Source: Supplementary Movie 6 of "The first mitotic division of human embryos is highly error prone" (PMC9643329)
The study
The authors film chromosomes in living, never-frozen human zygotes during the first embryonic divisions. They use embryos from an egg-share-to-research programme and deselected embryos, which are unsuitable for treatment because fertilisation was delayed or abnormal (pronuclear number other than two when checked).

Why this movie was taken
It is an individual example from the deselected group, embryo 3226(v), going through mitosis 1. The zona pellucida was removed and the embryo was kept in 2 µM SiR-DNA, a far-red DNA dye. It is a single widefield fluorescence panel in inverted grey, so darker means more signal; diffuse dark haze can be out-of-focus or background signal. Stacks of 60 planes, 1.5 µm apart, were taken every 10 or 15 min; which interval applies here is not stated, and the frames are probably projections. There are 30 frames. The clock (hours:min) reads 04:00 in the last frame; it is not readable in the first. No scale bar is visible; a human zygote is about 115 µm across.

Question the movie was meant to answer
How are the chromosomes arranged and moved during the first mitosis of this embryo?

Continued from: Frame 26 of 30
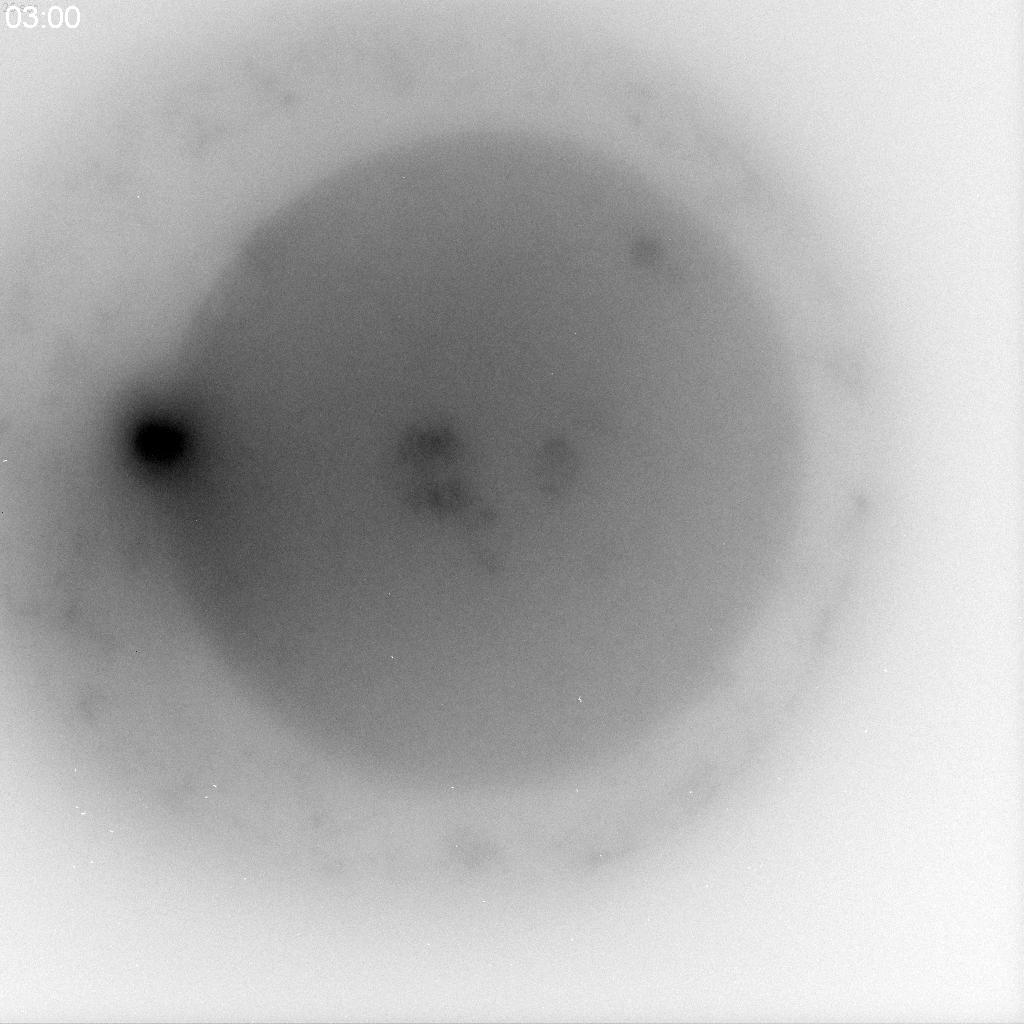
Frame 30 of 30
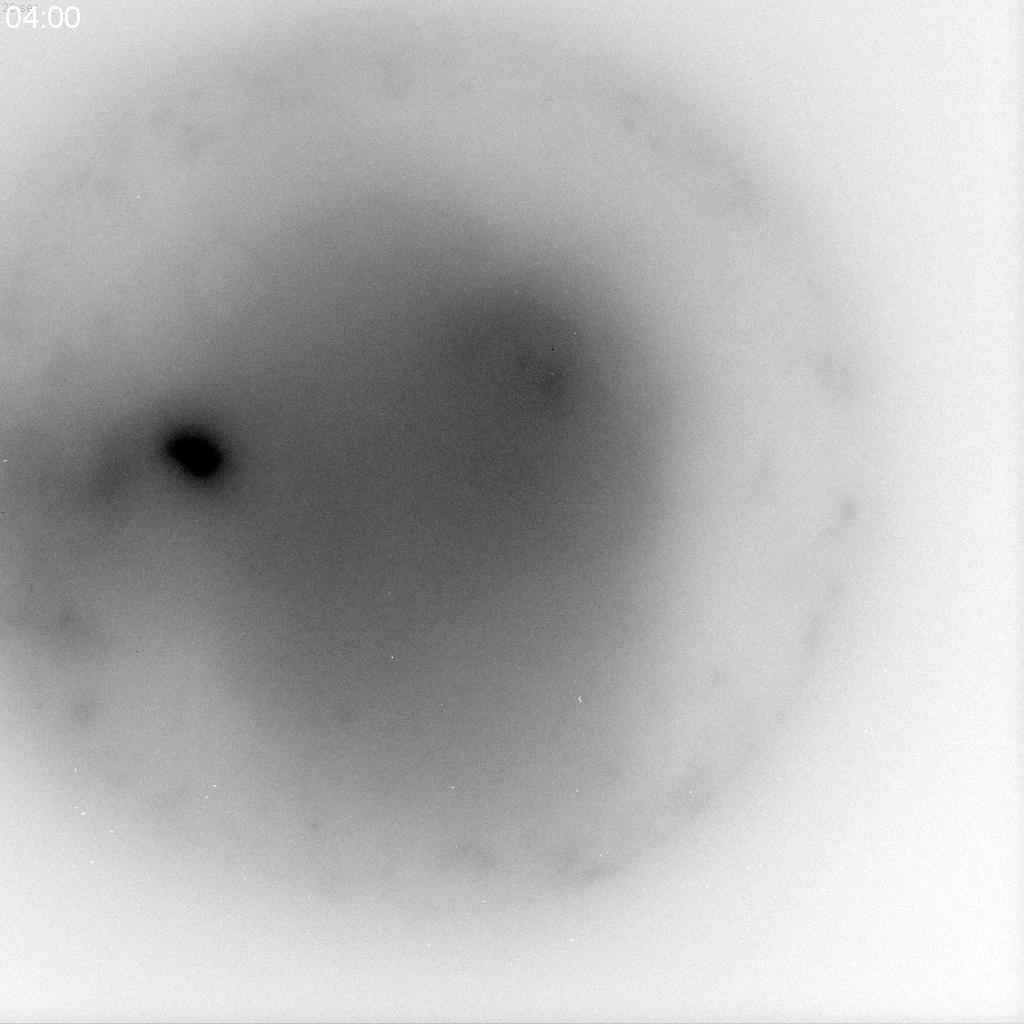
The zygote completes anaphase in two chromosome groups side by side, then begins rebuilding nuclei. The dense group's daughter masses part from about 9 to 18 µm by 03:15, then reach about 24 µm by 03:30, so segregation is fastest early. The neighbouring group already has pieces at two ends about 14 µm apart at 03:15, along a parallel axis, with chromatin between them that forms a thin SiR-DNA strand at 03:30: lagging chromosomes or a chromatin bridge. Another faint piece trails inside the dense pair, and one lies beside a daughter mass. Two parallel spindles fit this best, given the clear gap and unequal separation, but one broad spindle carrying ununited genomes is not excluded.

By 03:45 four larger, paler, rounded patches, roughly 8–12 µm across, suggest chromatin decondensing into separate nuclei, so each future daughter cell could be binucleate. A fifth, smaller and fainter patch lies beside one of them, where the stray piece had been, and may be a micronucleus.

The cell lengthens along the division axis from about 116 to 130 µm by 03:30 as it narrows, consistent with anaphase elongation. It then indents beside the polar body and becomes irregular, probably through actomyosin contraction. At 04:00 the nuclei are no longer distinguishable in the blur, a hazy dense patch on the side away from the polar body cannot be assigned, and completed cytokinesis is not shown.

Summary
This human zygote entered its first mitosis with scattered chromatin and segregated it in separate groups. Normally, pronuclear chromatin gathers where the pronuclei meet, envelope breakdown releases it, spindle microtubules unite it, and anaphase follows cohesin cleavage. For about 3 h 15 min before the clock's zero (if sampled every 15 min), SiR-DNA instead outlined about four separate pale areas, the largest about 20 µm wide, probably pronuclei, with no dense shared interface; their rims became granular shortly before mitosis. A compact, sperm-head-sized body darkened away from them. At 00:00–00:15 the chromatin condensed into at least five clusters, mostly near those areas, probably at envelope breakdown. By 00:45 these had formed two main groups about 21 µm apart plus a small third, and they stayed apart at 02:00. The densest group split by 03:00, and its masses were about 24 µm apart at 03:30; its neighbour separated in parallel, with chromatin trailing between its ends. Four paler, rounded patches and a fainter fifth at 03:45 suggest nuclei re-forming. The cell lengthened to about 130 µm, then became irregular and indented, and at 04:00 completed cytokinesis was not shown.

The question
The movie answers this well for arrangement and partly for mechanism. The chromosomes condensed as scattered clusters, gathered locally into two main groups and a small third, and never formed one plate (frames 14–25). The two main groups then separated side by side along nearly parallel axes, with lagging or bridging chromatin (frames 26–28), giving four main chromatin patches (frame 29). Separate gathering is clear; sister separation is well supported in the densest group and less certain in its fainter neighbour. The paper's movie list describes this embryo as having two separated spindles, and the gap and unequal separation fit that, but only DNA is labelled. The movie cannot show whether the groups are maternal and paternal, or how many chromosomes each daughter received, because parental origin, microtubules and kinetochores are unlabelled.

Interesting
1. The two main groups separated within about 15 min of each other, although they had not united for nearly three hours. A shared cytoplasmic anaphase signal could be triggering two spindles. I am confident of the timing and moderately sure of two spindles. In bovine zygotes, distant pronuclei build separate spindles that segregate chromosomes (PMC8563290). Imaging tubulin and kinetochores, with parental genotyping of each group, would test this.

2. The scattered clusters may be the direct result of several pronuclei that did not concentrate their chromatin at a shared interface. I am moderately sure of about four pale areas, less sure that all are pronuclei. A nuclear-envelope label and brightfield counts before breakdown would test this. The compact body is a separate puzzle: it stayed apart and faded between 00:30 and 01:00 as the embryo turned, so it probably left focus. An undecondensed sperm nucleus, a chromatin clump or an overlying sperm would fit; protamine staining and full-depth stacks would help.

3. The small third group stayed separate for over two hours, stretched toward the dense group just before anaphase, and fragments then lay beside one daughter mass, where a small fifth patch appeared at 03:45. These could be late-captured chromosomes forming a micronucleus. I am moderately sure they are chromatin, but their fate is unknown. Longer imaging with a lamina label and single-cell sequencing of both daughters would test this.

